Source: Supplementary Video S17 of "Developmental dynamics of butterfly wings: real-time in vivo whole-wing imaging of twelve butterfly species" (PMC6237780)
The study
The authors photograph whole wings of living butterfly pupae over days, in nine nymphalid, two lycaenid and one pierid species, to compare how wing tissue and wing colour patterns develop. In many pupae the forewing is lifted surgically to expose wing surfaces; in some with see-through cuticle it is not.

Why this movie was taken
It covers the dorsal forewing of Lycaena phlaeas (a lycaenid), seen through the semi-transparent cuticle of a pupa that was not operated on. There is no stain, fluorescent marker or genetic change: these are ordinary colour photographs, so colours are those of the cuticle and whatever shows through it. One pupa, one view, taken with a digital camera and a reversed lens. Photographs were taken every 1 min, starting about 39 h after pupation; the file holds only about 459 distinct images, so the real interval between them is uncertain. No clock or scale bar is given.

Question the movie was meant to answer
How does the appearance of the dorsal forewing change during pupal development, and where and when does each change occur?

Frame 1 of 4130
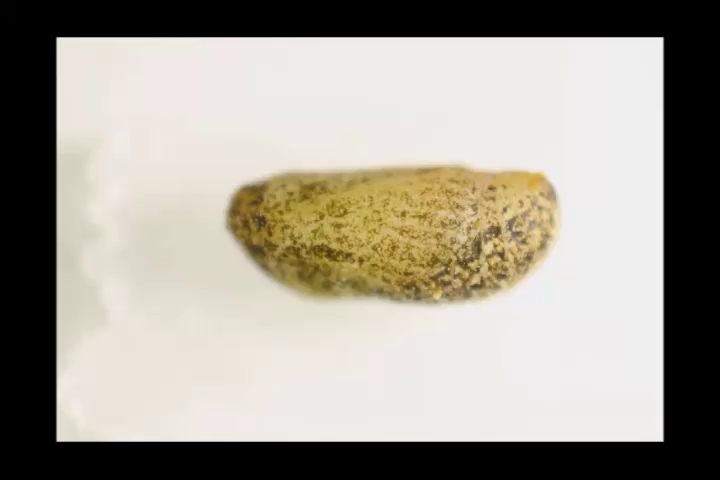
This copper butterfly pupa is building its adult wings beneath a hardened case, and at about 39 h after pupation the forewing shows no adult pattern. The forewing lies along the flank under its own sheath of cuticle, a large, fairly smooth field whose faint lines fan out from the thoracic end and probably mark the vein tracks. The segmented abdomen adjoins its outer edge. The dark speckling is probably melanised pupal cuticle, so it should stay fixed while anything changing beneath it reports on living tissue.

The wing is a flattened sac of two epithelial sheets, with tracheae and haemolymph in its veins. In other butterflies, scale precursors arise in rows at about this age, and each enlarges and pushes out a flat process that becomes a scale. Scale cells read positional signals, deposit cuticle and fill with pigment only late in pupal life, with melanin usually last. The wing is therefore probably still forming scales, consistent with the uniformly pale ground between speckles, although the cuticle could hide weak early colour.

The movie asks where and when the dorsal forewing's appearance changes in an unoperated animal. Individual cells cannot be resolved, so colour and opacity are the readouts.

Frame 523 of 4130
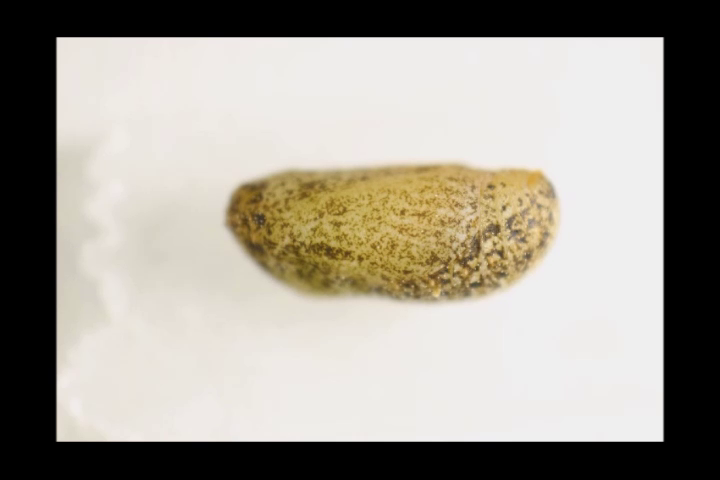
The forewing has still not begun visible pigmentation: no spot, band or darkened margin has emerged between the speckles. The ground over the wing looks marginally paler than at the start, but the abdomen lightens with it, so I would not read this as wing maturation; a small change in lighting or focus could explain it.

The speckles keep their places and shapes across both wing and abdomen, which supports the earlier view that they are pigment in the inert pupal cuticle. The slight displacement of the whole pupa carries them along together, so it does not show the wing growing or sliding beneath its case.

An unchanged surface does not mean an idle wing. Scale cells are probably still enlarging and extending their flat processes, as they do in other butterflies well before pigment appears, but such unpigmented growth would be hard to detect through this cuticle.

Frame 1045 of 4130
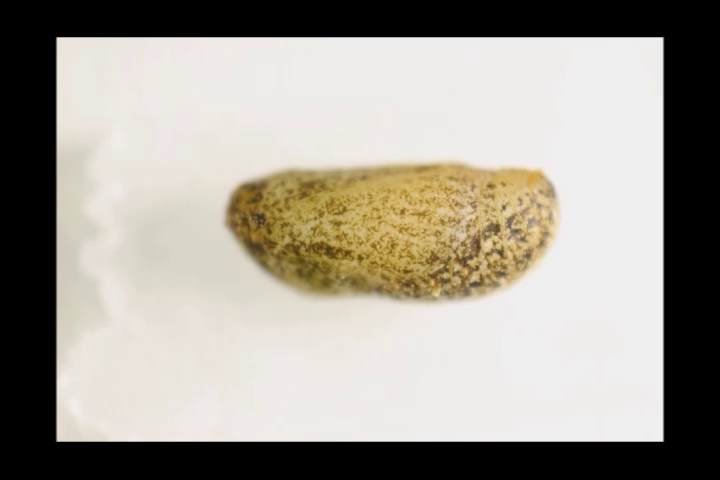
The forewing still shows no adult spots, bands or dark border, but the ground between its fixed speckles has lost some green and become a paler buff. The shift is slight and gradual, without a sharp front. It is strongest over the outer and rear wing and nearly absent in lightness at the base, while the strip of body below the wing stays olive. The abdomen and the pale surroundings hardly change, so this is more likely to be the wing itself than a drift in the camera.

One possible cause is growing opacity. In another butterfly, the pupal wing turns gradually from transparent to grey-white, probably as scales grow (PMC3931798), because unpigmented scales scatter light. Such a layer would mask the greenish haemolymph and fat body beneath. Loss of green from those tissues would look similar. Either way, this is not yet pigment patterning, and the uncertain image interval prevents a firm rate.

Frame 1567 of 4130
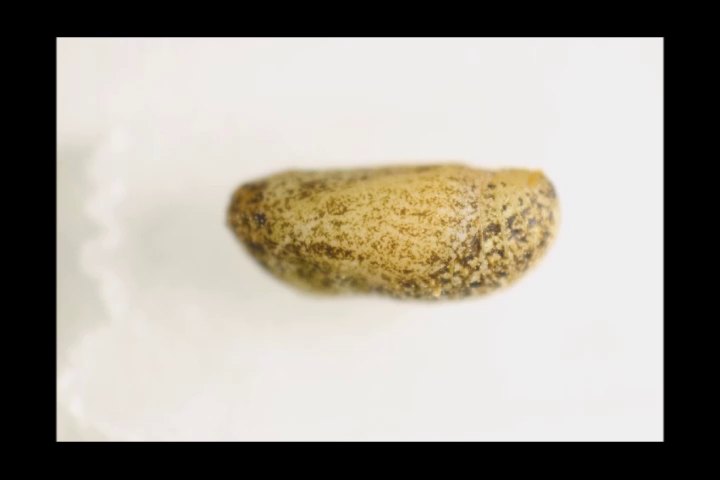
The forewing continues the paling of the last interval rather than showing a clear pigment of its own. The ground between the speckles becomes lighter and less green, most over the outer and rear wing, and gains only a trace of yellow near the outer and rear margins. The abdomen changes less, the body strip below the wing stays olive and the pale surroundings hold their tone, so the change belongs to the wing.

Thickening scales that scatter light and hide green tissue beneath would explain a wing that grows paler without becoming more strongly coloured. A first trace of yellow or orange pigment could contribute, since adult dorsal forewings of this species are copper-orange and in another butterfly red appears before the black ground (PMC3931798), but nothing here requires it. The speckles remain fixed, and no adult spot or border has emerged, so I see no evidence of melanin deposition in the wing yet. Late in the interval the front of the head begins to redden faintly beneath its speckles.

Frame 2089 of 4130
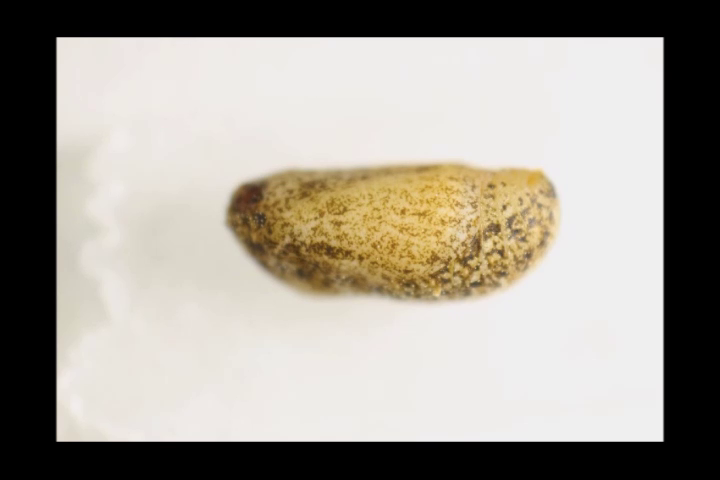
The pupa is now pigmenting a head structure, almost certainly the adult compound eye, well before any adult pattern shows on the forewing. A patch at the front of the head, on the ventral side, deepens steadily in place from orange-brown through rust to dark maroon. In insect eyes this sequence commonly reflects ommochromes filling the pigment cells that optically screen each facet. The cuticle's speckles stay fixed around it, so the new colour most likely lies beneath them.

The thoracic strip alongside the wing, probably dorsal, also changes from olive to tan-brown. Fading green tissue, thickening adult cuticle or early body pigment could each contribute.

The forewing becomes slightly brighter and, for the first time, distinctly yellower, most in its outer half, still without spots or a dark border. This could be the first pigment entering scales, but it has not deepened towards copper, so maturing, light-scattering scales or loss of green beneath fit as well.

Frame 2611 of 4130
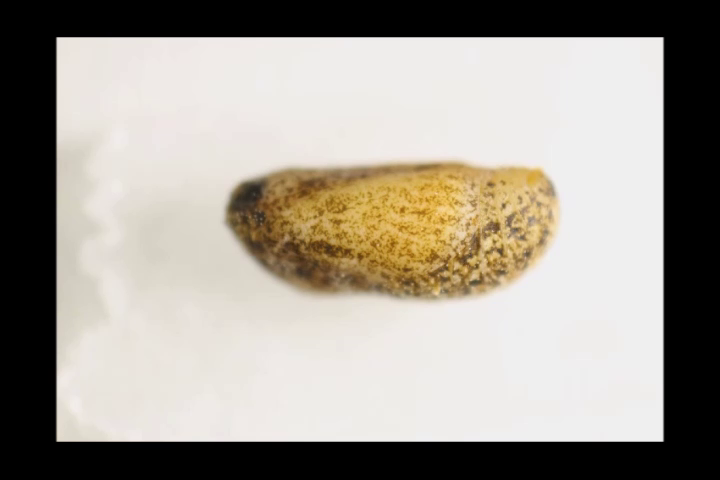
The forewing is now probably filling scales with warm pigment. Its middle and outer ground deepens from straw yellow to golden orange, most clearly late in the interval, while the adjoining abdomen stays pale buff. This contrast argues against a camera shift or whole-body loss of green, and makes orange scale pigment more likely than my last note allowed. The colour rises diffusely, and no spot or dark border has emerged, so visible melanin patterning of the wing has probably not begun.

The presumed compound eye passes from maroon to nearly black, mostly in the first half, as expected if screening pigments accumulate until little light returns from it.

The body is also maturing around the wing: the thoracic strip turns greyer brown, and the ventral strip beside the wing's leading edge, which probably holds antenna and legs, browns gradually, sharpening the wing's outline. Adult cuticle or scales darkening there would fit, though the pupal case hides which.

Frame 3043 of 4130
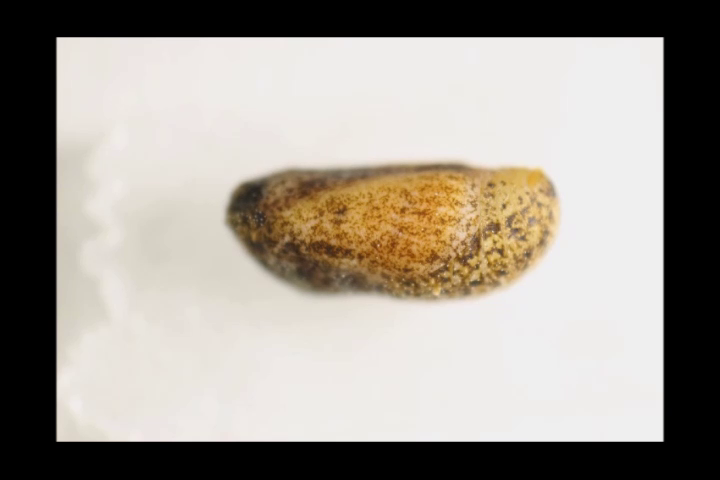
The forewing is now filling its scales with copper-orange pigment, and melanin may be starting in one small place. The ground stays golden at first, then deepens to orange late in the interval, most strongly in the outer half toward the abdomen, while the wing base stays buff. The abdomen remains yellow, so the change belongs to the wing. In this species such orange probably comes from pigment synthesised within the scale cells, although colour alone cannot identify it.

A small patch in the middle of the basal half turns from brown to nearly black at the end. Its position fits a spot of the adult discal cell, where scale cells would be switching to melanin, but it overlaps existing cuticle speckles, so this remains tentative. No dark border is visible yet.

The thoracic strip turns from brown to dark grey, while the ventral strip beside the leading edge deepens to a darker brown and greys only along its outer margin. Adult body cuticle or scales are probably melanising there ahead of most of the wing.

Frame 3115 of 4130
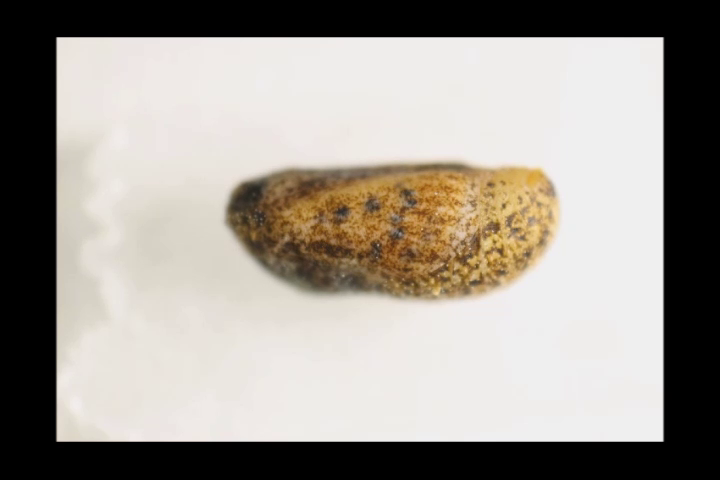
The forewing is now melanising its adult spots, which confirms that last note's dark patch was a true spot in the discal cell. That spot darkens first. Others then emerge at the cell's outer end and in a staggered row beyond it, first toward the leading edge and mid-wing, with the rearmost spot becoming distinct last. This arrangement matches the adult copper.

Each spot appears as a faint grey smudge and deepens to near-black in place while the cuticle speckles stay fixed, so separate groups of scale cells beneath are darkening on site rather than pigment spreading from one source. In other butterflies, patterning genes assign scale fates earlier, and melanin enzymes such as tyrosine hydroxylase later act in those areas; the same is probable here. All this takes under 2% of the movie, far faster than the orange rise.

The ground between spots dulls slightly, perhaps from early diffuse darkening, but no dark border has formed.

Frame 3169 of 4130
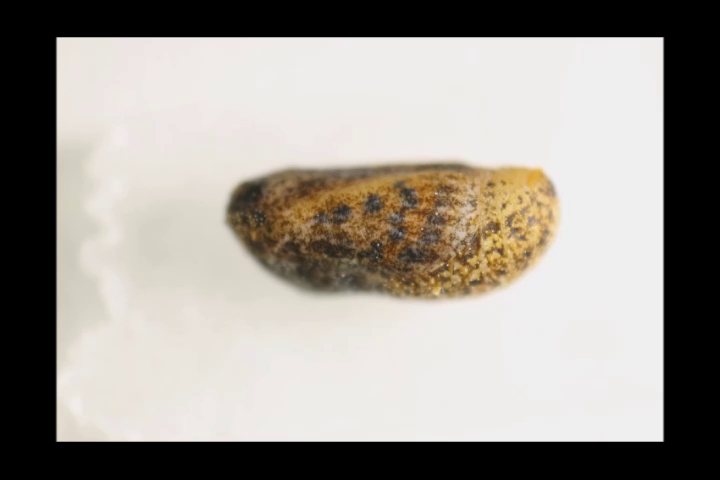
The forewing is now starting to melanise its dark outer border, after the spots. Beyond the staggered spot row, the scale cells first darken in a patch toward the rear edge, already faint at the start of the interval and near-black by its middle. Grey patches then deepen in mid-wing, and last toward the leading edge, forming a broken band. The outermost rim stays pale. Separate patches suggest that each compartment between veins darkens somewhat independently before they merge, and the rear-to-front order suggests that their timing is graded along the margin, although overlying speckles make their exact outlines uncertain. In another butterfly, black pigment also starts as central patches within a marginal element and then spreads sideways (PMC3931798).

The existing spots become larger and more solid, probably as more scales within each assigned area fill with melanin. A smaller spot also sharpens on the base side of the discal-cell spot, fitting the adult's basal cell spot. The orange ground turns browner by the end, including near the base and leading edge, so diffuse darkening has probably begun there too. The abdomen keeps its yellow, so this is wing maturation rather than a lighting change.

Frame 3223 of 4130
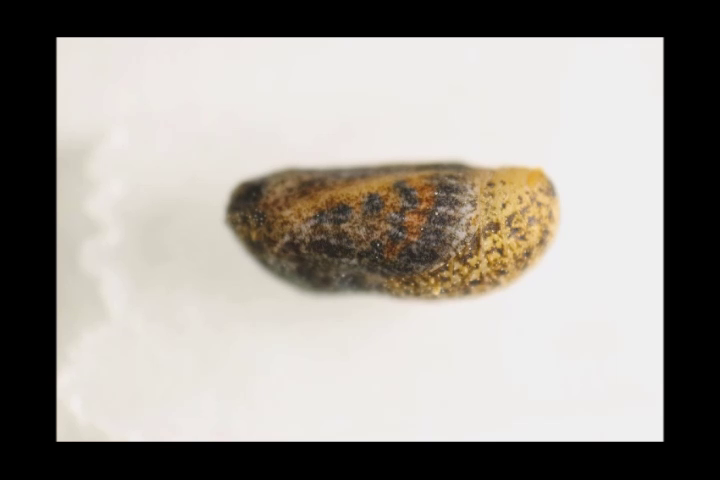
The forewing is joining its separate border patches into one dark band as melanin fills the scales between them. The band becomes nearly continuous, most solid toward the rear edge. Nearer the leading edge, dark fingers reach outward between pale streaks, so melanisation is advancing toward the still-pale rim, perhaps compartment by compartment between veins.

Meanwhile, scales between the outer spot row and the border deepen from golden to reddish copper, first in mid-wing and near the rear, then more clearly toward the leading edge. The fixed abdomen colour supports a change in the wing. Their redness rises only a little while their yellow and brightness fall, so orange pigment may still be accumulating or maturing beside scales that melanise, but a chemical shift within existing pigment, or dark tissue gathering beneath, could look similar.

The inner wing near the leading edge stays golden, while the rear basal ground turns greyer, consistent with diffuse melanin in the adult's dusky base. The discal spots change little, apart from slight darkening between them and toward the base.

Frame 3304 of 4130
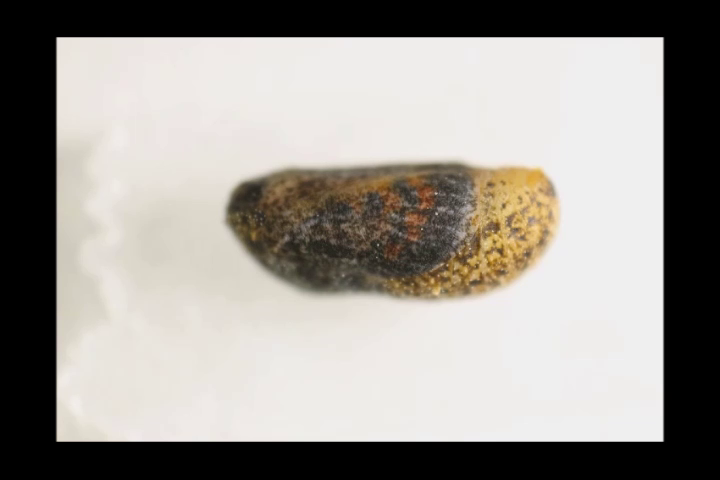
The forewing is now extending its dark border outward, as melanin fills scales toward the once-pale rim. The dark fingers widen steadily and the pale streaks between them narrow, first toward the rear and then toward the leading edge. The mid-wing rim lags and its outermost strip is still less than half darkened, so the band is not yet solid there. This supports outward progress along the compartments between veins.

The copper zone beyond the outer spots becomes a darker red and breaks into discrete blocks as darkening closes in around it. Similar reddish copper now appears inside that spot row, where the ground was golden, so the same change probably continues inward from the outer wing while melanin is being deposited.

The basal and rear ground dims to grey-brown, and the gold near the leading edge shrinks to a narrow, duller strip, lowering the contrast of the discal spots. The greyness now reaches ground that is copper in the adult, so my dusky-base explanation may be incomplete: the darkening hindwing or body beneath could contribute. The abdomen stays yellow.

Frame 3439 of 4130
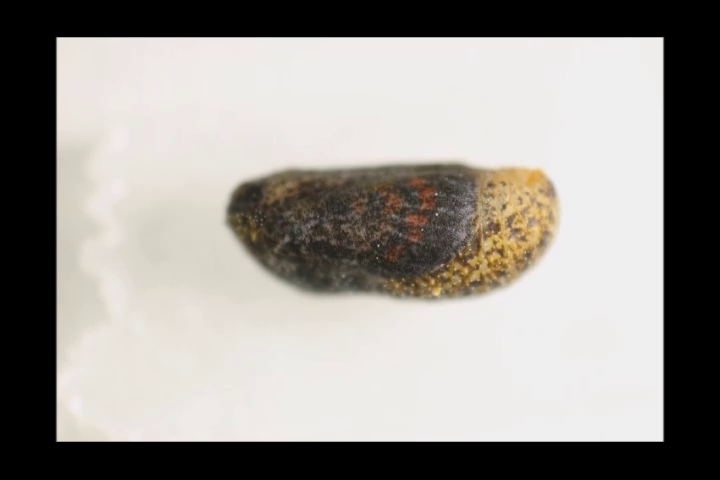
The forewing is now darkening as a whole, so its pattern loses contrast instead of gaining new elements. The last gold near the leading edge dulls through brown, mostly in the first half of the interval, leaving small rusty patches around the spots. The basal and rear ground deepens to near-charcoal, and the discal spots, which earlier stood out because they melanised first, almost merge with it. Along the border the outermost rim, including its slow mid-wing part, now fills most of its remaining pale streaks.

The copper blocks beyond the outer spots keep their places but turn a deeper, duller red, so these scales hold their identity while less light returns from them. The abdomen begins to change too: its ventral side fades from yellow to buff in the second half with little loss of brightness. The pale surroundings hold steady, which rules out a general dimming.

Melanin is probably still entering ground scales, and the dark hindwing beneath may add to it. Warm-season adults of this species can have heavily dusked forewings, so this individual may be such a form, though its rearing conditions are not given.

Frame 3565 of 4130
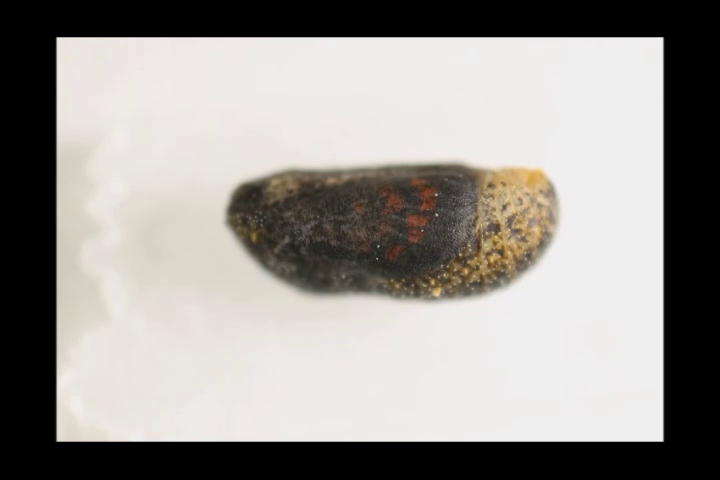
The forewing is finishing its melanisation while colour change spreads over the abdomen. In the inner and rear wing, the remaining brown mottling fades gradually to charcoal and the discal spots become harder to pick out. The border is now almost uniformly black, with its pale streaks nearly gone. The copper blocks beyond the outer spots keep their places and remain clearly red, so these scales are not being overtaken by melanin, and their sharp edges support stable scale identities.

The abdomen, which had begun to lose yellow on its ventral side, now greys between its speckles along the flank and dorsal side, where broad golden areas shrink towards small dots, while its tip stays orange. Adult abdominal scales or cuticle are probably darkening beneath the pupal case, later than the thorax and wing.

At the same time the ventral strip beside the wing, near the head, turns paler in sudden steps, about the middle of the interval and again at its end. Pigment would not be lost so abruptly, so the case may be starting to lift off the antennae and legs beneath, with fluid giving way to air. The steady pale surroundings argue against a lighting shift.

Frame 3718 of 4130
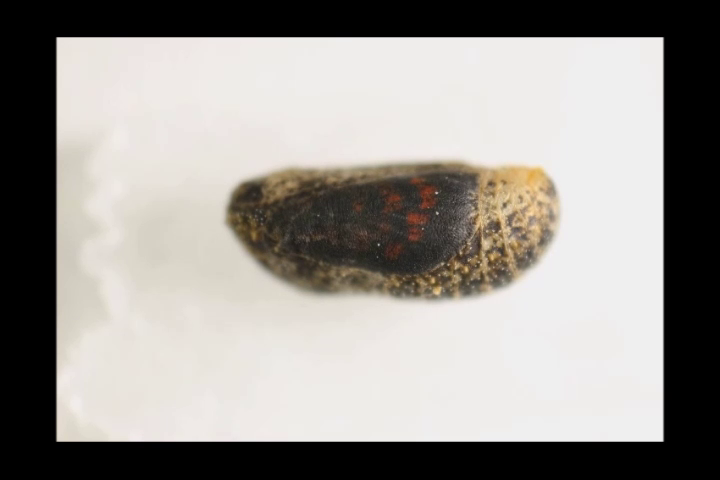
The pupa is probably entering its last pre-emergence phase, with the old case becoming physically separate from the adult inside. After the ventral strip near the head, which had already paled, the dark dorsal thorax now turns buff again. This begins as a small patch near the abdomen and spreads forward in steps; late in the interval the head pales and the ventral strip lightens further, so the dark eye stands out. Deposited melanin would not fade this way. In a moth, moulting fluid is fully absorbed about an hour before emergence, and a metallic sheen then appears on the adult's scales (PMC8950211). An air gap here would scatter light, hide the dark adult body and make the pupal speckles conspicuous again. Pale adult hairs are a less likely explanation.

Pale lines along the wing's edge and the abdominal segment joints fit cuticle loosening there. The wing itself reaches nearly uniform charcoal before faint basal mottling returns, while its copper blocks persist. At the end the outermost rim and the abdomen's flank, until then still darkening, also start to lighten. Fluid loss may therefore explain part of the abdomen's recent change. No case splitting is visible yet.

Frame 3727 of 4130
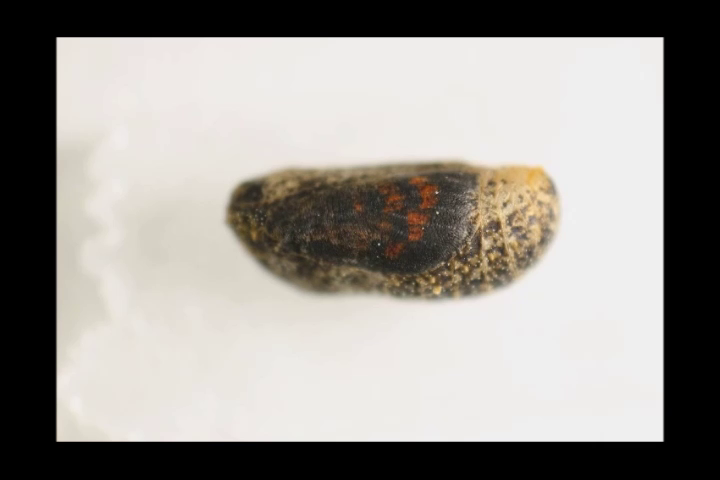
The forewing is probably now starting to dry under its case, because its copper blocks step from dull dark red toward brighter orange within about one distinct image. Smaller copper patches inside the outer spot row also become easier to see, and the brown basal mottling strengthens, while most of the border stays black apart from its lightening outer rim. The abdomen's flank and dorsal side lighten slightly as well, continuing a change begun just before. The pale surroundings hold their tone, so this is not a general lighting change.

Pigment synthesis elsewhere took far longer, so a sudden brightening in place more likely reflects optics. If air replaces fluid around and within the scales, their chitin scatters more light and the same pigment looks lighter and more orange. This would extend to the wing the separation that reached the thorax and head earlier, as part of a change across the body. A rapid chemical change in the pigment is possible but less likely.

My earlier reading of deepening red and overall charcoal as continuing pigment deposition may therefore have been too strong, since wet scales could have contributed. The case remains unsplit.

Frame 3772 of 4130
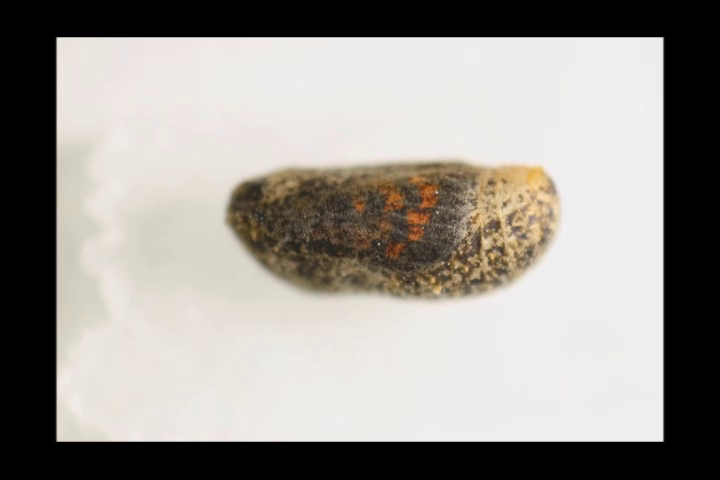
The forewing is continuing to dry, and most of its brightening falls early in this interval. The copper blocks gain about twice as much brightness as in the first step and then level off, holding their places and outlines. The border turns dark grey with fine pale streaks, first along the outer rim beside the abdomen and slightly later toward the rear edge, which stays darkest.

Melanin is not normally removed from finished scales, so greying is better explained by air entering between wing and case and within the scales, scattering light over unchanged pigment. Brown mottling also strengthens across the inner wing and along the leading edge, as expected if the pupal cuticle itself is becoming more visible over the air gap. The streaks may follow scale rows or fine creases in that cuticle; I cannot tell which.

The flank and dorsal side of the abdomen lighten over the same few images, recovering much of the brightness they had lost, and the thorax and head pale slightly further. Fluid withdrawal beneath the whole case would explain this better than an event confined to the wing. All regions then hold steady. The adult is nearing emergence, but the case remains unsplit.

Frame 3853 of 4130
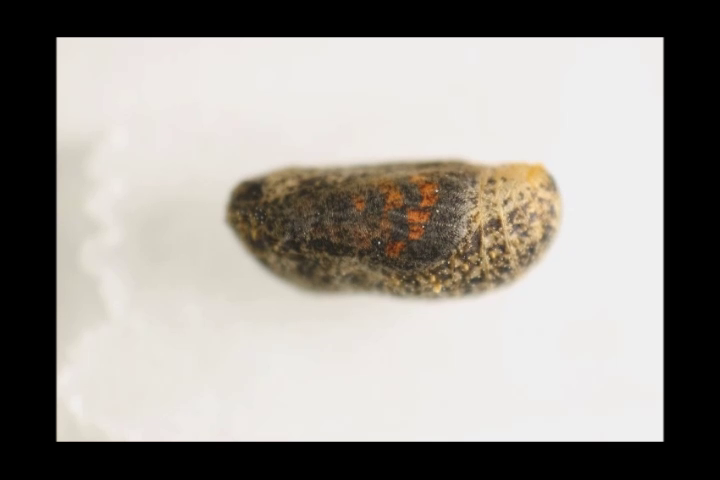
The adult appears to be in a holding phase: the forewing has finished its pattern and most of its probable drying, and now waits under an intact case. The copper blocks keep their outlines and brightness, and the border stays dark grey with pale streaks instead of returning to black. That persistence fits a stable air layer over finished scales better than a passing change in fluid, although air itself cannot be seen here. No further pigment appears to be added.

The pupa lies almost perfectly still until the last distinct image, when wing, abdomen and head all shift slightly toward the ventral side, the abdomen most and the head least, and the rear end reaches a little farther back. The adult may be starting to move; in a moth, rhythmic body contractions precede emergence (PMC8950211). One small displacement in images spaced this widely cannot show pumping. The case shows no split.

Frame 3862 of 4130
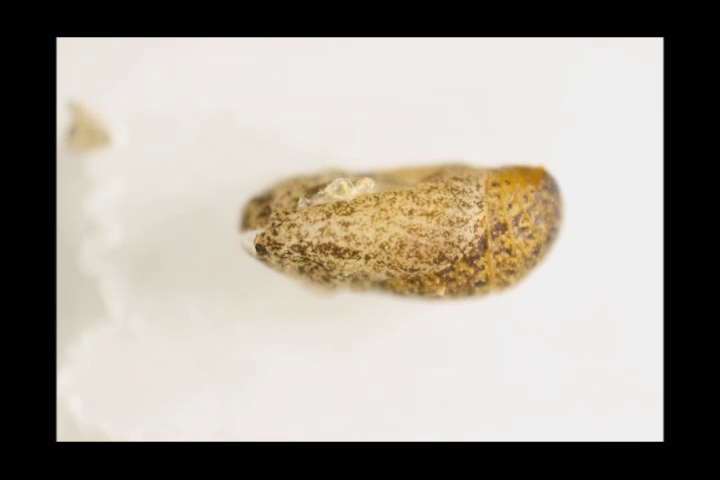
The adult has emerged, leaving an empty pupal case. The copper blocks and dark border vanish together between successive distinct images, while the cuticle speckles remain on a pale, translucent shell. This confirms that the speckles belong to the pupal case and the wing pattern to the adult beneath. The abdominal case changes the other way: it was buff just before emergence and is now amber, deepest at its ventral rear end. Fluid left behind by the adult, perhaps meconium, probably wets the shell.

The case has split along its ventral side, between the wing sheath and the plate that covered the eye, antennae and legs, and it gapes at the head end. In a moth, forward-moving waves of contraction burst the old cuticle at a suture of the dorsal thorax (PMC8950211); the dorsal midline is out of view here, and the exit itself was too quick to see. Crumpled whitish membranes at the split are probably shed tracheal linings or inner cuticle. The gap then narrows, perhaps as the emptied shell recoils. A tan object beyond the head might be the adult's wing underside, but I cannot confirm it.

